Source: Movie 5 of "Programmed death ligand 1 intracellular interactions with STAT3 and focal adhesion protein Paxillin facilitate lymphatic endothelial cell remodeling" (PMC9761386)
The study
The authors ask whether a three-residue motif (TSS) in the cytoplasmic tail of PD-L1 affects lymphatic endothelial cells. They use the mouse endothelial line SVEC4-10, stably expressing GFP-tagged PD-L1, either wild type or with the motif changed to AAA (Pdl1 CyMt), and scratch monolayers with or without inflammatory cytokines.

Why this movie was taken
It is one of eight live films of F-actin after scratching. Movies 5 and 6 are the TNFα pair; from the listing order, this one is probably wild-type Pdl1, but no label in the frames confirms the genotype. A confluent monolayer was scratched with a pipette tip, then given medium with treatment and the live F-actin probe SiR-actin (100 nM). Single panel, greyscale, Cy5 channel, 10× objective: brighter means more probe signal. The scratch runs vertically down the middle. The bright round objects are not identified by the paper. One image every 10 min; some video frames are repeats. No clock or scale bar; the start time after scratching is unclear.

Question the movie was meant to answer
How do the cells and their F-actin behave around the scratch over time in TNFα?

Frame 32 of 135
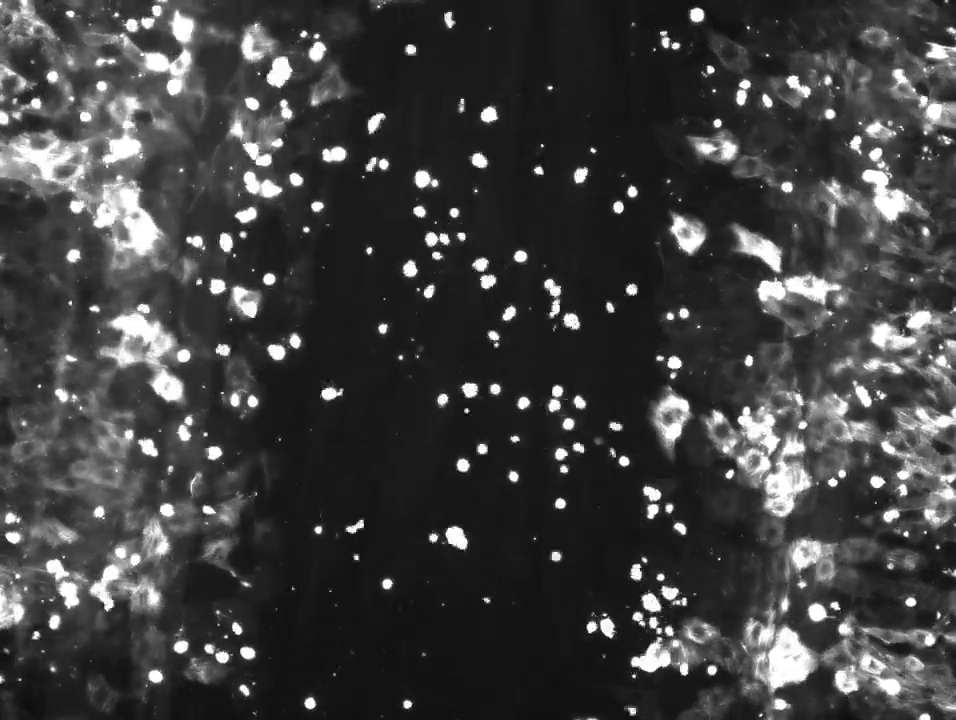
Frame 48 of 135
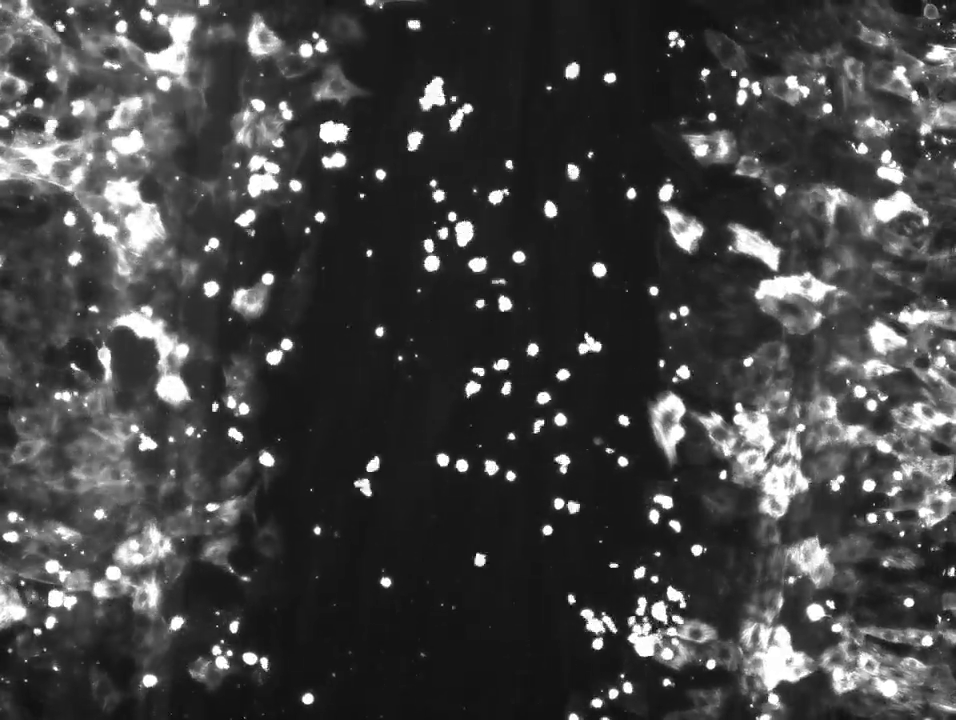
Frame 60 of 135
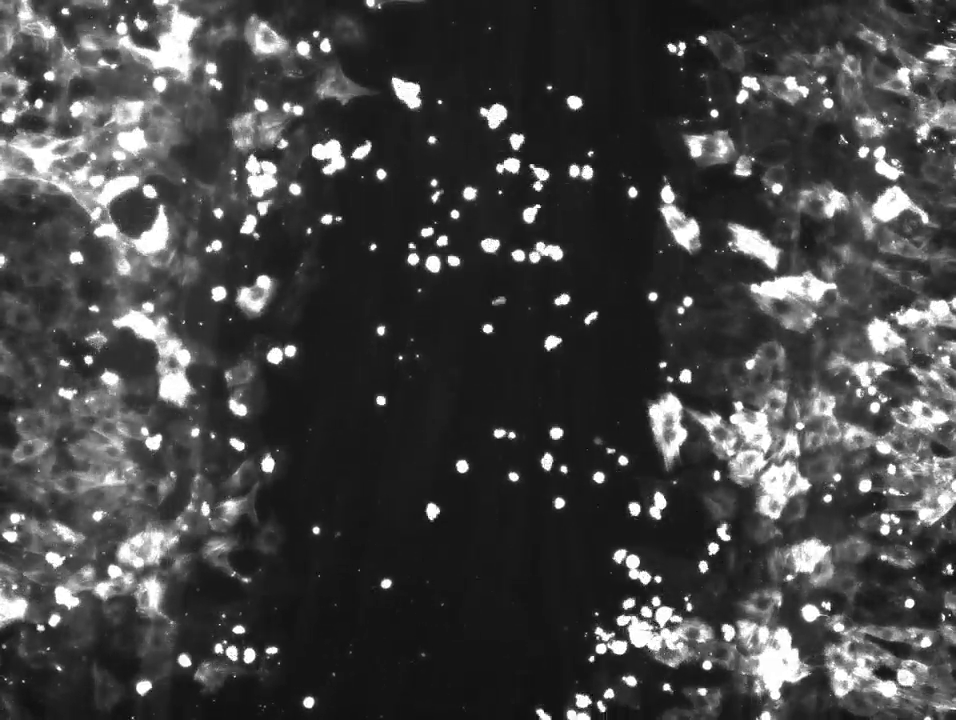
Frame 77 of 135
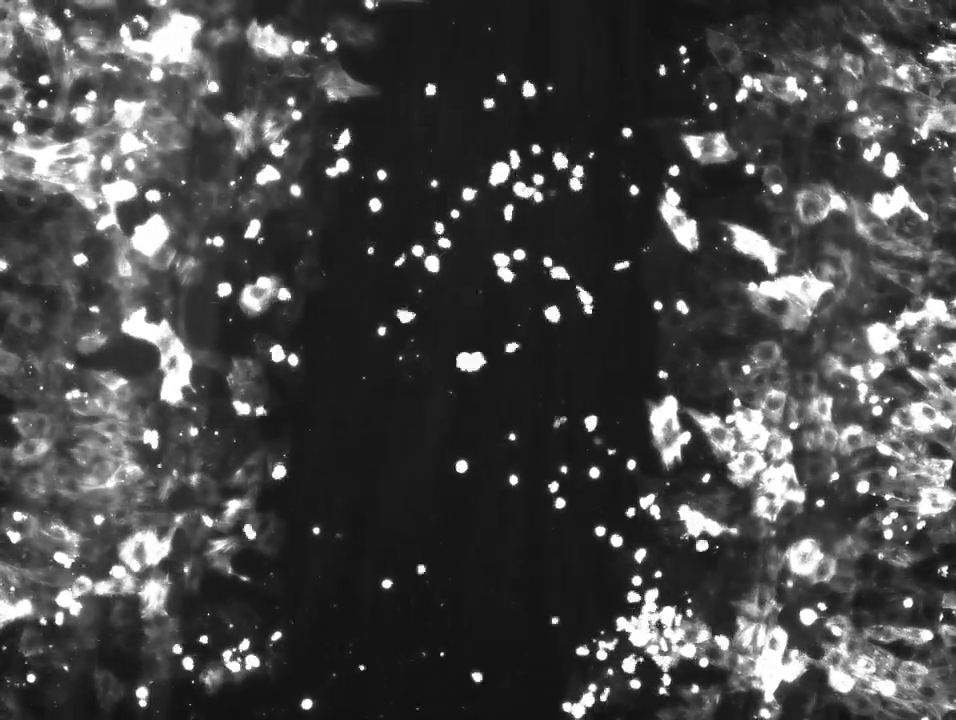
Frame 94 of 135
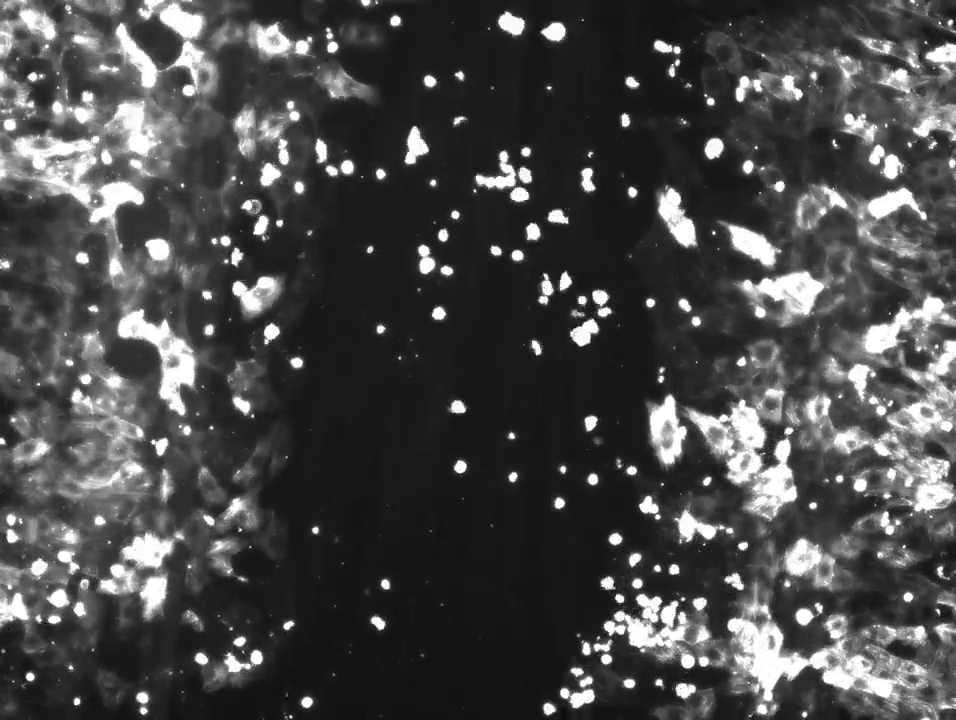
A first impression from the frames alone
Bright clusters part within about 10 minutes, leaving round spaces cupped by F-actin-rich crescents. Seen: compact bright clusters turn into round spaces with thick bright arcs in single imaging steps, three times over several hours, whereas the spaces change slowly afterwards. Inference: sudden loss of a junction or adhesion under tension fits this asymmetry of speed. The first space is evenly and faintly labelled and appears to contain a nucleus-like disc, so bright cells may be recoiling off a thin dim cell instead of exposing bare substrate. Other possibilities are a cell lifting out, a large vacuole or a fluid-filled dome. In other endothelia TNFα promotes stress fibres and gaps, but this film cannot assign the cause.

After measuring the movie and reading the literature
Actin-rich cell clumps suddenly part, leaving holes
Three clumps of actin-rich vessel-lining cells behind a scratch abruptly part and pull back into bright crescents around a hole within about 10 to 30 minutes, and similar holes appear in two of five other films; a tear under tension is the likeliest but untested cause.

What needs testing comes first: no file here carries a junction or membrane marker, a z-stack, faster sampling, a contractility inhibitor or replicate fields, so mechanism is inference.

Behind the left edge of the scratch, 3 of 3 named actin-bright clumps come apart abruptly and leave dark spaces cupped by bright crescents. Two holes go from nothing to 2,274 and 1,772 pixels between consecutive distinct images and then keep a similar area for many images. The first reader's account is slightly too strong: event 1 begins with partial detachment at frames 37-39, and event 2 opens over frames 58-60, then shrinks by about 40% and widens again. Surroundings do not jump or blur. A whole-field search ranked events 3 and 1 first and second of 21; event 2 was only about ninth, little above its time-reversed control.

Speed and concave edges favour a tear with recoil. The signal balance is less clear: total signal falls 5.8-13.4% and bright area 8-19%, and saturated area rises in only one event. A cell partly lost from the clump therefore remains possible, especially in event 2, where a bright ball appears. The best support is one event in Movie 6: a clump splits at frame 44, exposes a space as dark as bare scratch, and is recovered by cells over the following images. Movie 3 has a similar hole at frame 87. Thus 2 of 5 other films show the multi-cell form. All 5 show some abrupt retraction or rounding, mostly of single cells, including the films listed as vehicle (15 of 65 hits viewed). TNFα is not identified as the cause.

Whether a thin dim cell lies under hole 1 is undecided. Its floor is brighter than the scratch and a neighbouring gap, but equals the commonest dim level of that margin and the floor of the other holes. The nucleus-like disc was there before opening, so it was not uncovered.

The source paper's text, legends and Figs 2 and 3 do not report these events; Fig. 5 and the supplementary images were not viewed. The nearest opened paper describes contractile tearing of smooth-muscle sheets, fast then slow; TNFα gaps that reclose are known in other endothelium. What remains new is the setting only. Junction and membrane markers at 30-second intervals, z-stacks, a myosin inhibitor and less probe would decide it.

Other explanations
1. A dying or dividing cell rounds up or lifts out (about 22%). For: most of the 15 events viewed elsewhere are single cells rounding or shrinking; a bright ball sits in hole 2 at 58-59 and at its edge later; signal loss of 5.8-13.4%; the paper's caspase counts rise late with IFNα plus TNFα (Fig. 2E). Against: no ball in hole 1 when it opens; crescents are several elongated bodies reshaped in the same step. May be the trigger of hole 2.
2. Vacuole or fluid dome (about 7%). For: round outline, even floor, no z-stack. Against: hole 2 joins a pre-existing dark gap; the Movie 6 hole matches bare plastic and is recovered by cells, but that is one event in another film.
3. Focus, drift or splice artefact (about 1%). Against: surroundings unchanged, no global jump, repeats identified.
4. Contributing cause, not excluded: SiR-actin, a jasplakinolide derivative (established knowledge), serum-free medium and light; every film contains the probe.

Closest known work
Nearest opened: PMC10008632. Contractile forces open holes in smooth-muscle sheets; cells over the hole tear, retract (peak about 150 µm/h), then slow; modelled as brittle fracture then dewetting. Same: sudden parting, fast then slow. Differs: smooth muscle, multilayers, no scratch or cytokine, ends in 3D clusters.
Also opened in passages: PMC12454053. TNFα in HUVEC gives stress fibres and gap/JAIL cycles. Same: TNFα, endothelium, live actin, gaps that reclose. Differs: border gaps; no multi-cell rupture in the passages read.
Abstracts only: PMC13469578, PMC11525174, PMC11661440, PMC8396467.
Left as new: only the setting, namely SVEC4-10 with SiR-actin, behind a scratch, at actin-bright clumps.

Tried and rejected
Area thresholds 32-45 found no hole because floors sit at 47-50; replaced by 80 and 100. First detector run returned nothing; rerun at half size. The time-reversed control is not empty: 9 hits in Movie 5, up to 384 px in Movie 6 and 312 px in Movie 3, so small hits (including event 2's own 280 px) are not evidence alone. Hits per movie (21, 11, 16, 5, 20, 13) were not compared between treatments: debris, brightness and tissue cover differ and there is one field each. The area series misses event 2 at 58-59 and event 3 at 109 because the seed point was not dark then. My first draft wrongly gave the frame-92 hit as event 2; corrected. Genotype not established from pixels.

